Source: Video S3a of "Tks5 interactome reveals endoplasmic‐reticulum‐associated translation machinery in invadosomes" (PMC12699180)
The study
Invadosomes are dynamic actin-based structures that cells use to interact with and degrade extracellular matrix. They can be organised as dots, rosettes or linear forms. The authors look for components shared by these forms, using the invadosome marker Tks5, and use live imaging to examine the endoplasmic reticulum (ER) around rosettes.

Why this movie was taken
It is one of several live recordings of rosettes, chosen because they are the largest invadosome form and the easiest to image. The cells are NIH-3T3-Src, Src-transformed mouse fibroblasts, with no drug treatment mentioned. Red is lifeact-mRuby, which labels F-actin; white/grey is KDEL-GFP, which labels the ER. The movie is a single merged panel, a small crop (95 by 104 pixels) around one rosette, with 100 frames. The methods give spinning-disk imaging at 37 °C, one acquisition every 2 min for 4 h; whether this file keeps that interval is not stated. No clock or scale bar is visible in the two frames seen.

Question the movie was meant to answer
How do the actin rosette and the ER signal in and around it behave over time, and is there any relation between the two?

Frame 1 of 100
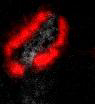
The Src-transformed fibroblast has built an invadosome rosette, a ring of dense F-actin on its matrix-facing surface. In such cells, active Src phosphorylates scaffolds including Tks5, which help recruit the machinery for branched actin assembly. The actin turns over continuously while membrane-type and secreted proteases degrade the matrix, so a rosette is maintained by constant polymerisation and can expand, break or dissolve. The ER, a membrane network that makes secretory and membrane proteins and stores calcium, could support this locally, but it might also simply fill whatever space the actin leaves. The recording probes whether ER and actin change together, and in what order.

Here the rosette is already assembled, as an elongated and incomplete ring. Lifeact shows F-actin unevenly loaded along it, with its thickest stretches flanking a gap at one end and another opening at the opposite end, so assembly and disassembly are probably not balanced equally around the ring. KDEL-GFP shows ER occupying the core along its long axis, densest beside the first gap and largely absent from the actin band. Fainter ER lies outside beyond that gap, which may therefore be a passage into the core, though one optical plane cannot show whether the two pools connect or whether ER enters from above.

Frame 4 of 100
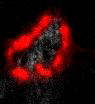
The rosette is remodelling by moving its actin belt, and the core is widening on one side. The thick F-actin arc beside the first gap thins, shifts outward and by now has broken into two dense segments joined by weak lifeact signal. The opposite long wall moves the same way but less far, so this is partly drift of the whole structure and partly true widening. That wall meanwhile gathers F-actin into one dense patch. Because rosette actin turns over within minutes in other work, the wall probably advances by assembling on its outer face and disassembling on its inner face, rather than by sliding intact.

The ER stays in the core and reorganises. KDEL-GFP first sharpens into a strand leading from the gap, then spreads into a looser mesh with some signal near the displaced wall. Dark pockets remain in the widened area, so ER has not filled it uniformly. Actin movement and ER spreading overlap too closely to say which leads.

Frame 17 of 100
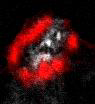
The rosette is redistributing its F-actin around the belt, while the ER in its core becomes denser. The separate segments beside the first gap rejoin, then thicken into a broad mass that bulges toward the core and nearly closes the gap. The long wall evens out into a smoother arc, whereas the wall facing it shrinks to an isolated patch, leaving weak lifeact on both sides. Assembly therefore probably outpaces loss in one sector while the reverse holds in another.

KDEL-GFP gathers early into a small focus mid-core, which intensifies and is later accompanied by a second. A separate ER patch, already near the re-forming actin, brightens along its inner face as that mass thickens. ER could be supporting local assembly, or advancing actin could be compacting it; vertical movement could also brighten it. Core ER persists as the gap closes, so it does not need a wide opening there, which favours entry from above or elsewhere.

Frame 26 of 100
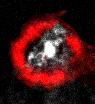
The rosette is closing and rounding into a more even belt around a wider core, as ER builds up at its centre. Closure is not steady: the actin mass at the first gap splits again and ER extends between the pieces, then F-actin fuses them and bulges inward until it touches the central ER. The bulge then disappears, leaving a smooth arc continuous with the long wall. The opposing wall extends from its isolated patch into an arc, but lifeact stays weak at both its ends, so assembly probably still lags there.

The central KDEL-GFP focus enlarges through the splitting, fusion and smoothing alike. It keeps growing as the core widens, which weakens simple compaction by actin; ER delivery from above or local gathering of membrane fits better, though a focus shift could contribute. Near the wall, ER instead yields to the bulge and returns as a looped mesh once it is gone, suggesting that dense actin excludes ER locally.

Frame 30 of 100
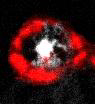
The rosette is breaking its smooth belt back into segments, while ER consolidates into one large central mass, so the earlier closure was temporary. The long wall thins and F-actin becomes discontinuous along it, leaving a small isolated stretch, though the sector at the former first gap stays thick. The opposing wall shifts outward, widening the core, and only later splits in two. Local disassembly, or stretching of the belt faster than new actin is added, could explain this.

Central ER first merges with a neighbouring arm, elongates, then rounds into a broader mass with short extensions. The looped mesh is lost early, but a small ER patch clings to the wall until it fades, leaving a pocket nearly empty of both KDEL-GFP and lifeact. ER therefore does not simply fill space freed by actin; membrane gathering is likely, though movement out of focus could contribute. Weak F-actin also appears beneath the central mass, so the core is not strictly actin-free.

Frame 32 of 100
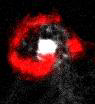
The rosette is building F-actin inward from its thick sector until it abuts the central ER, while the belt opens beside that sector. The weak lifeact signal beneath the ER mass expands, then merges with the wall into a dense hook that displaces or covers the loose ER mesh there. That signal was therefore probably early ingrowth, as in the earlier bulge toward the core. Meanwhile the long wall rejoins into a more continuous arc, and the opposing wall reduces to one compact patch as its second fragment is lost or absorbed. Assembly and loss again differ by sector.

The central ER persists and develops a flatter face against the actin, consistent with exclusion or mechanical confinement; saturated KDEL-GFP hides any further compaction. This mass preceded the dense ingrowth, so ER could favour local assembly, but contact alone does not show it. Faint ER now spans the new opening toward the outside network, offering a possible lateral connection.

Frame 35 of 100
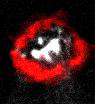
The rosette is dismantling its second inward actin growth and rebuilding its belt, while the central ER changes from a compact mass into a branched one. The ingrowth first persists against the ER, which widens and becomes indented along the contact. F-actin there then turns patchy and is lost, leaving weak lifeact between the ER and the thick sector. Disassembly fits this better than outward sliding, since the actin becomes patchy in place.

Before the ingrowth is gone, the opposing wall lengthens from its patch into an arc, narrowing the opening beside the thick sector; actin freed by disassembly could feed this, but the overlap does not prove it. The long wall fragments, moves inward and then rejoins.

KDEL-GFP shows an ER arm reaching into part of the vacated area, again consistent with dense actin restricting ER. A small focus also appears separately, either budding from the mass or gathering from nearby mesh. ER contact therefore did not suffice to keep the adjoining actin assembled.

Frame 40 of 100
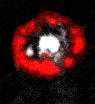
The core ER fragments and then regathers, while the rosette closes its belt and opens it again. The separate focus moves up against the branched ER, which divides into an elongated body and a cluster of smaller pieces reaching toward the long wall. By the next frame most of these have rejoined, and the mass then rounds up, leaving one focus beside the wall. Such quick reversal suggests that the pieces are mobile parts of one ER network, possibly linked by tubules too thin or out of plane to see.

F-actin nearly bridges the opening beside the thick sector as the ER divides. The opposing wall then thins near that junction, leaving an isolated patch, and the long wall later becomes segmented. ER regathering precedes most of this breakup, so belt opening is unlikely to have triggered it. Weak lifeact and KDEL-GFP mingle beneath the mass, perhaps residual or new core actin, but no dense ingrowth follows. Faint ER now extends toward the reopened gap.

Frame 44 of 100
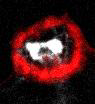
The rosette seals its opening beside the thick sector, while the core ER stretches from a round mass into two connected lobes. The opposing wall rejoins its isolated patch and narrows the opening to a slit, then F-actin fuses across it into a broad, smooth arc. ER lying in the opening becomes mixed with lifeact and largely disappears as the arc thickens, as expected if dense actin displaces it. The long wall thins and briefly opens, then mostly rejoins, leaving a small break with faint ER.

The weak core actin did feed another short ingrowth, which reaches the ER as it becomes bilobed, shifts beneath one lobe, then fades. The ER pieces rejoin, narrow to a cleft and end linked by a thin bridge over a pocket. Actin could have helped indent the ER, but the pocket widens as the ingrowth fades, so ER tubule dynamics or pulling on the membrane probably contribute too. Closure leaves abundant core ER, again arguing against that opening being its only supply route.

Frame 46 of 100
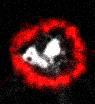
The core ER separates into two dense bodies as the rosette loses its remaining ingrowth. The bridge between the lobes thins and then disappears. Faint KDEL-GFP still joins their ends nearest the thick sector, so the link has probably moved rather than been cut. One body lengthens along the belt's inner edge and shows a small round ER-free spot that was absent one frame earlier, perhaps an organelle or a passing gap in the membrane; the other stays central.

Core lifeact shrinks to specks among the ER and is then lost, leaving a loose ER mesh. The lobes part most widely as this actin goes, which weakens the idea that it wedges them apart and favours ER remodelling.

The thick sector shifts outward while the far side follows only slightly, so the core truly widens. The belt keeps pace: summed lifeact rises by about an eighth, mostly in the far wall, and the ring ends connected all round with only small notches, including near the recently sealed opening. Assembly is therefore probably matching the expansion, although saturated lifeact hides part of the change. ER mesh occupies only part of the new space.

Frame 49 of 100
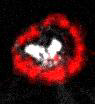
The rosette shifts its belt away from the thick sector as the two ER bodies briefly fuse and begin to part again. The bodies first merge into one irregular mass spanning the core. A cleft then reopens from the far side, leaving them joined near the thick sector. This supports the earlier view that they are mobile parts of one ER network.

On the far side, F-actin weakens while faint lifeact appears beyond it, and the belt then re-forms farther out as a bulge. Assembly outside and loss inside would explain this. The thick sector has meanwhile moved inward, reversing its earlier shift, and the belt is more segmented, with faint ER at a thin lateral junction.

Lifeact spreads weakly through the ER mesh beside the thick sector, then concentrates in a spot against the already fused ER. This is probably new core actin assembly, although vertical movement could contribute. Because the cleft opens on the opposite side, this spot is unlikely to be wedging the ER apart.

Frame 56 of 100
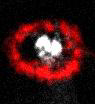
The core ER parts and regathers again, this time in step with the growth and loss of an actin ingrowth. The lifeact spot beside the ER enlarges and joins the thick sector, pressing against one ER body, while the two bodies separate until only a faint bridge of mixed KDEL-GFP and lifeact links them. Once the ingrowth is gone, the bodies rejoin into one compact mass, which later becomes notched and lobed over weak core lifeact. The earlier dismissal of this spot as a wedge was therefore too firm: actin may help displace the ER, although it meets mainly one body and parting had already begun.

The belt withdraws its far-side bulge and seals the thin lateral junction, whereas the opposite lateral wall later fragments. As ER regathers, it leaves the sealed side nearly empty, so space alone does not retain it. A thin ER strand reaches the far wall, and faint ER later occupies a gap there, perhaps a lateral connection.

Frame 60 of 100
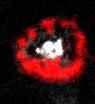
The rosette builds another broad ingrowth from its thick sector, starting where weak core lifeact and KDEL-GFP were already mixed. An ER extension first reaches toward that sector, with a small F-actin spot beside it; the actin then fills in around the contact, and the ER ends with a flatter edge against it. ER contact therefore precedes the densest assembly here, compatible with local support, but mixed actin was already present, so the order does not prove cause.

The core ER parts into two bodies as the actin thickens, then rejoins while the ingrowth persists. This weakens the previous note's link between ingrowth loss and ER regathering.

F-actin also redistributes: the fragmented lateral wall becomes a continuous arc, whereas the recently sealed side and adjoining far wall move inward and break into patches. Faint ER appears in the formerly empty pocket and later between these patches, probably as thin tubules using the openings, while the dense ER stays central.

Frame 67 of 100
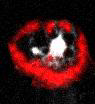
The rosette dismantles its broad ingrowth almost at once and widens its core, while the ER stays gathered and later sends out a satellite. Within one frame the dense actin against the ER gives way to a mesh of weak lifeact and KDEL-GFP, so ER contact again fails to stabilise it. The patchy side wall then rejoins into a continuous arc and moves outward with the thick sector. Assembly has probably recovered there, but the far wall, continuous midway, ends split into segments.

The central ER goes from elongated to bilobed to one pointed mass. Lifeact spots reappear beneath it while it is still bilobed, and persist as the lobes merge, further weakening a simple wedge model. A small ER focus then separates and brightens in the widened side, joined by faint signal, so it is probably a node on thin tubules. Most of that space stays empty. The pointed tip continues as faint ER toward a far-wall gap, possibly a tubule passing through.

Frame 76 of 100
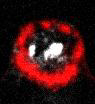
The rosette builds and dismantles another broad ingrowth while rounding its belt, and the ER satellite persists as a second dense body. The core lifeact spots first clear, leaving an ER mesh as the thick sector thins outward. F-actin then bulges inward beside that mesh, away from the dense ER, and spreads into a slab. The central ER extends toward the thick sector as the bulge grows, so dense ER contact is probably not needed to start assembly, though faint ER lies nearby.

The slab flattens the central ER's facing edge, then largely withdraws within one frame, leaving mixed weak signals and a darker pocket. An ER arm soon points there, again consistent with actin confining ER.

The satellite dims, then brightens beside a temporary side-wall opening, where faint ER reaches outward. It stays against the wall after F-actin reseals it, so local membrane gathering outlasts the opening. The far wall closes partly, then breaks into patches again, so its assembly remains unsteady.

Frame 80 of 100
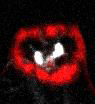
The ER satellite leaves the side wall and moves into the core, ending close to a thin stretch of the thick sector, which shows that its stay at the side wall was temporary and not a fixed attachment. As it does so, the tip of the central ER's arm appears as a separate focus, then rejoins the main mass by the next frame. The resulting lobe almost reaches the satellite before the dense bodies part again, as expected of mobile parts of one network.

Where that lobe had been, a small spot of mixed lifeact and KDEL-GFP appears, enlarges and is met by a new ER arm. This could be core actin assembling next to ER, but saturated ER signal may have hidden earlier actin, so their order is uncertain.

The far wall moves inward and its patches largely link up, flattening the belt, while the thick sector thins and segments near the satellite and the opposite side wall weakens. Lifeact rises by about a quarter in the far wall but falls by about a sixth in the thick sector and a third in that side wall, a net loss of roughly an eighth. Disassembly therefore probably outweighs assembly in this interval, with the far wall as the exception. ER leaves large pockets beside both side walls nearly empty, again showing that it does not simply fill available space.

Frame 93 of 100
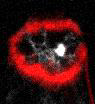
The rosette first contracts and then rounds and widens, while its core ER gathers into one mass and partly spreads into a mesh. The thick sector thickens inward across a broad front until it abuts both ER bodies, the side wall near the former satellite opens, and the core becomes narrow. The sector then thins, F-actin seals that opening, and the far-wall patches join into a continuous arc farther out. A smaller ingrowth later rises to meet the ER and gives way to mixed weak signals. These two inward pulses come about nine frames apart, close to the spacing of the earlier ones, and ER contact stabilises neither.

The satellite and central body stay apart through the contraction, with a small focus appearing between them, then join within one frame as the core reopens, leaving a small remnant. The merged mass compacts toward the opposite side wall, which opens nearby; faint ER briefly spans this gap, a possible lateral connection.

The dense mass then shrinks by more than half while faint looped KDEL-GFP strands appear across the widened core and shift toward the thick sector. Summed KDEL-GFP inside the rosette falls by only about a tenth, so dense ER is probably unfolding into tubules and not leaving the core, though a focus change could reveal tubules too.

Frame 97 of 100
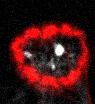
The rosette reseals its open side wall and gains F-actin while its belt becomes beaded, and the core ER stretches and rounds up again. Weak F-actin spans the side opening almost at once, wavers, and ends as a thin continuous wall. The far wall thickens inward locally, then turns into bead-like patches as it moves toward the core; the thick sector thins and later becomes segmented too. The beads stay joined by weaker lifeact, and total belt lifeact rises by about a tenth as signal falls in the thick sector and rises elsewhere. Actin is therefore probably concentrating into separate assembly sites, perhaps resembling the individual invadosomes that can build rosettes in other work; overall disassembly fits less well, except within the thick sector.

The central ER extends toward the thick sector as mixed lifeact there clears, becomes bilobed, then retracts into a round body and leaves a small focus behind. No dense actin ingrowth accompanies this, so ER can change shape without one pushing it. The looped KDEL-GFP mesh gives way to weak, diffuse signal, and a new ER focus appears late beside the former satellite's wall. Membrane may be regathering from tubules, or a node may have entered the focal plane.

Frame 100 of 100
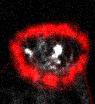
The rosette fuses its far-wall beads back into one thick, continuous arc within a single frame and keeps it, while the thick sector stays segmented and its middle patch becomes more isolated. The far-wall beads were therefore short-lived, either filled between by new assembly or merged sideways, and not lasting separate sites. The recently resealed side wall thins again and ends with a notch of weak lifeact, so actin upkeep there remains fragile.

The central ER stretches again toward the thick sector, then becomes lobed, with small KDEL-GFP foci and mesh strands beyond its tip. The focus already lying there blurs into a strand first, consistent with membrane moving along tubules. No dense ingrowth accompanies this. The focus beside the former satellite's wall dims, then brightens into a second dense body, favouring local gathering, though focus could contribute.

Across the movie, ER stays in the core through repeated belt breakage and closure, but dense ER only builds up after the first dozen frames, is most extensive near midway and is down to small bodies now, when belt lifeact is close to its highest. The association lasts, yet the amount of dense ER does not follow the amount of F-actin.

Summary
The Src-transformed fibroblast maintains its rosette by continuous F-actin remodelling, probably with assembly and loss balanced differently in each sector. The frame interval is uncertain: these are the first 100 of the 241 frames of the whole-cell recording S1. If S1 spans the stated 4 h, frames are 1 min apart and this movie lasts about 99 min; at the stated 2-min interval it lasts about 198 min.

At frame 1 the rosette is an elongated, incomplete belt with faint ER in its core. By frame 26 it has rounded and widened, and ER has gathered centrally. From about frame 17 to 92 the thick sector, which faces the nucleus, repeatedly pushes actin inward and dismantles it, while other sectors break and reseal. The core ER divides, rejoins and changes shape, with two bodies at frame 46 and a satellite at frame 76, as expected of mobile parts of one network. Dense ER is most extensive near frame 48 and then declines; by frame 93 much of it has spread into a mesh. At frame 100 the rosette survives with a continuous far wall, a segmented thick sector and small dense ER bodies.

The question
The movie answers this partly. It clearly shows a lasting spatial relation: ER stays in the core, is mostly absent from dense F-actin, and is far denser there than in the visible surroundings (frames 32, 46, 76). Dense actin probably confines ER, which flattens against ingrowths (32, 60) and sends arms into vacated areas (35, 76).

The temporal relation is inconsistent. ER contact precedes dense actin around frames 57–60, but an ingrowth starts away from dense ER before frame 76, contacted ingrowths still collapse (35, 61), and ER changes shape without one (97–100). Dense ER shrinks late while belt F-actin rises. In S1 it is gone by about frame 112, yet this rosette persists to frame 241 with weak core ER, so dense ER is not needed for survival over that span. In the companion S3b another rosette loses its core ER and its belt over the same frames, so rosettes differ. Causation and ER function remain untested in one plane of one untreated rosette.

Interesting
1. Core ER becomes dense while the core widens (frames 17–32) and persists when the belt is nearly closed (46). Mean core KDEL-GFP roughly triples by frames 44–50 while the cell body gains about 30%, so the rise is mainly local. ER may be delivered from above, as z-stacks of these cells have shown (PMC5966458), or be retained locally. I am fairly sure of the enrichment in this plane, but unsure of the route; vertical movement could contribute. Fast z-stacks, a second ER membrane marker and photobleaching of core KDEL-GFP would test this.

2. The thick sector pulses inward almost regularly, with peaks near frames 17, 23, 33, 42, 51, 59, 67, 75, 82 and 92, mostly 8–10 frames apart. The far wall, neighbouring rosettes and perinuclear ER show no matching rhythm, which argues against a focus cycle. In S1 the regular pulsing stops after frame 100, about when dense ER is lost; this may be coincidence. A local assembly–contraction cycle biased by cell polarity could drive it. I am confident of the recurrence in this rosette, not of its generality or cause. Imaging Arp2/3 and myosin II across many rosettes, then briefly inhibiting each, would test this.

3. One ER body contains a small round KDEL-GFP-free spot in frame 46 only. It could be an organelle passing by ER, such as a lysosome or secretory vesicle, or just a membrane gap. My confidence is low. Co-imaging lysosome, mitochondrial and MT1-MMP markers, or correlative electron microscopy, would identify it.

